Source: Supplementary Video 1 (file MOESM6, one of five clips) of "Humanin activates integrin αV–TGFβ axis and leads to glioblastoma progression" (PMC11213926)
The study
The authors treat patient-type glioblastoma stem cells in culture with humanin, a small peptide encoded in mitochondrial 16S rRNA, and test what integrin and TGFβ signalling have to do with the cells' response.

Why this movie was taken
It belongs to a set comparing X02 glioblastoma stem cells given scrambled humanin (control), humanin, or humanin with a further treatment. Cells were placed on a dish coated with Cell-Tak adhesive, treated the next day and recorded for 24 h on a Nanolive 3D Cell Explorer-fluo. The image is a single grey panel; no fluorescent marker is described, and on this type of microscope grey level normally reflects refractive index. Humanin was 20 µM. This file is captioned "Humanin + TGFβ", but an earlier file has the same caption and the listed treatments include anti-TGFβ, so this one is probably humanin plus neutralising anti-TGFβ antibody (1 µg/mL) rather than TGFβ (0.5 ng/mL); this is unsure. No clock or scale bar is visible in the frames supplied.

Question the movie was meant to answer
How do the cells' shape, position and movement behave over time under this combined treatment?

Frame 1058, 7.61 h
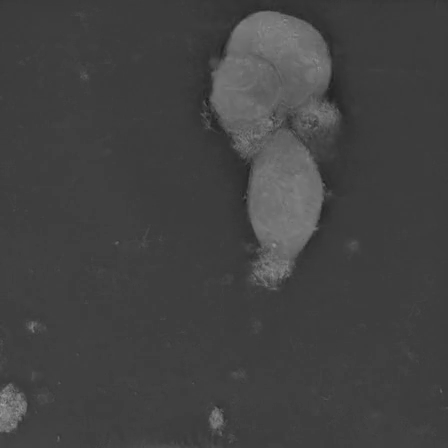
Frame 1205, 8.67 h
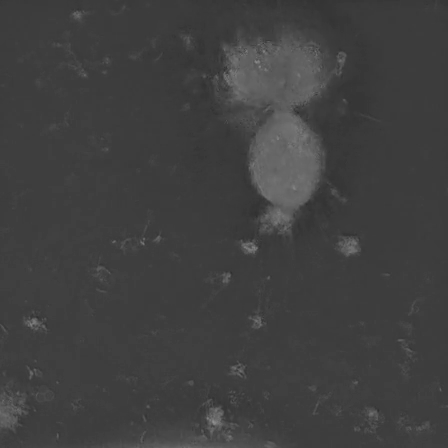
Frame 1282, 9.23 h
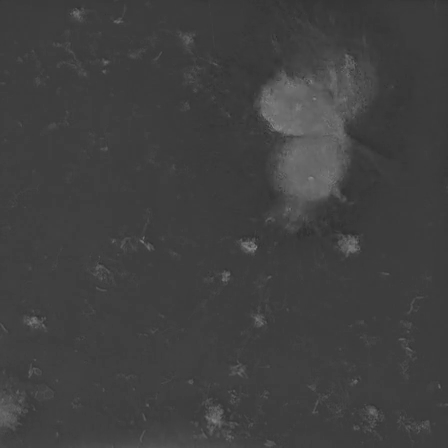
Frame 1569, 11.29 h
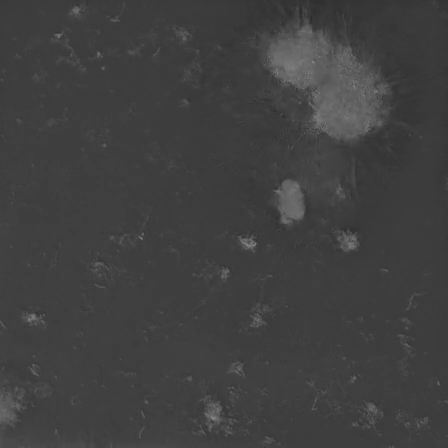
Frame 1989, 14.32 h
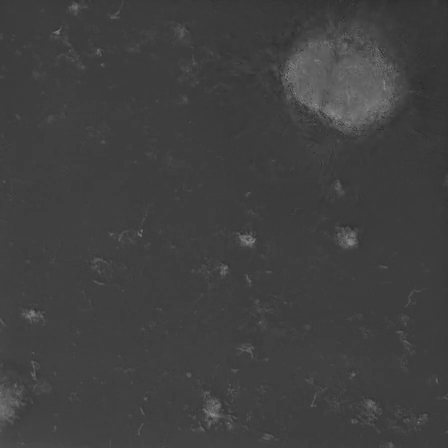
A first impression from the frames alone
Lower cell rises out of focus while sharp, blunt lobes appear near the dish: pressure-driven 'feet' or fragmentation. Seen: a smooth lobe grows on the lower cell's free flank. The body fades while the lobe stays sharp. At 11.65 h two separate sharp lobed bodies are present, and all are out of focus by about 12.06 h while the surface specks stay sharp. Known: poorly adherent, contractile cells can move on large blebs, and dying cells can break into pieces. Inference: the separate bodies may be places where one raised cell touches the focal plane, so the cell stands on blunt, changing contacts like an amoeboid cell rather than falling apart. Repositioning of blunt pods over minutes, followed by a haze approaching the pair, would be an unusual way for a glioblastoma stem cell to rejoin a cluster.

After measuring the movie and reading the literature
Raised tumour cell extends blunt, shifting lobes
In one glioblastoma stem cell (1 cell, 1 movie), the body blurred out of the imaged plane while blunt lobes stayed sharp and shifted for about an hour; lobes were seen joined to the body before and after a 36-minute gap in which no join was visible, and the blur then moved toward neighbouring cells.

First, the limits. This is one cell in one movie (1 of 1), in a single plane. The 3D stack, death dye and contractility inhibitor that would decide the mechanism are not available, so contact with the dish, force and cause are untested.

What is seen is real, with one correction. In a clip probably showing humanin plus anti-TGFβ, the lower of three glioblastoma stem cells rounds up and buds a blunt lobe at frames 1471-1477, while still joined to the upper pair; contact is lost later. A neck joins lobe and cell until about 1519. The body then fades to a cell-sized haze while the lobe stays as sharp as the specks. In 15 of 15 kept frames from 1531 to 1615 no link is visible, and the lobe moves 38 px in about 16 minutes. At 1621 a second sharp body appears. The bodies are joined at 1639 and 1657 at both thresholds used, whereas joins at 1633 and 1651 depend on threshold. All leave the plane by 1675. Speck edges stay stable, although another sharpness measure dips by about 20% at 1639-1651.

The best account is one raised cell sending lobes into the imaged plane (about 70%). The neck, later joins and coherent haze argue against fragmentation, but the long unlinked stretch argues for it and no death marker exists (about 15%). The haze then moves toward the pair and fades into its lower edge by about 1807-1831. Rejoining is likely but not proven: the pair's later area, about 8,300 px, is no larger than the 8,051-8,614 px measured before merging.

The first reader's stronger wording is only partly supported. Pressure is untested; early lobes are smooth, later ones angular or fringed. Walking cannot be told from being pulled or carried.

The full sequence was found in 0 of 4 other movies, on sampled frames. Blunt lobes occur in humanin alone, small blebs in scrambled humanin and 'Humanin + TGFβ', and another cell here blebs earlier. No treatment effect can be claimed.

The paper measures only velocity and distance from these movies and scores filopodia elsewhere. The nearest paper opened, PMC5906457, shows blebbing after weak adhesion in melanoma. What is left is a single unlabelled glioblastoma stem cell example. The next step is to reopen the original 3D stacks for this window.

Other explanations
1. Dying or fragmenting cell (about 15%). For: rounding, rapid shape change, no visible link in 15 of 15 frames at 1531-1615. Against: joins at 1639 and 1657, and a coherent haze that moves. No death dye, so early apoptotic blebbing is not excluded.
2. Abnormal division with cytokinetic blebs (about 8%). For: prior rounding, two joined bodies at 1633-1639. Against: first lobe is a small side bud (about 1,000 px against 3,400-4,000 px), no furrow seen, no two stable daughters. No nuclear label.
3. Second object drifting in (under 3%). Against: budding and neck seen.
4. Focus shift, drift or reconstruction artefact (under 5%). For: a roughly 20% dip in one speck measure at 1639-1651. Against: speck edges stable and lobe edge falls about fivefold.
5. Passive pulling or floating, lobes as by-products: a variant of the best explanation, about half of its probability. Nothing measured separates it from walking.

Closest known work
Nearest paper opened: PMC5906457 (passages read). Melanoma A375 cells bleb continuously on uncoated glass; c-Src inhibition causes de-adhesion and blebbing; confined cells form one large persistent leader bleb. Same: weak adhesion goes with lobing, and large blebs can last. Left as new: only a single unlabelled example in a glioblastoma stem cell with several shifting, joining lobes on a raised body.
Abstract only: PMC4651903 (TGFβ promotes rounding and blebbing in melanoma; here TGFβ is probably blocked); PMC4328143 (stable-bleb migration, zebrafish); PMC13286362 (review of amoeboid cancer cells); PMC11082118 (glioblastoma motor-clutch migration).
Three glioma- or glioblastoma-worded bleb searches returned no glioblastoma bleb paper and a fourth only PMC11082118. The index is limited, so absence is not shown.

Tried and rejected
Focus change, drift and repeated frames tested and unlikely, with one partly contrary measure stated. Second object rejected by the neck. Haze as background rejected by an empty box. Treatment specificity not supported. Pair area dropped as evidence of rejoining: it was equally large before merging. Haze centroid before 1675 includes the sharp lobes and was not used as a track. Component number in a check includes pair-edge fragments and debris. No absolute speed given, as pixel size is unknown.

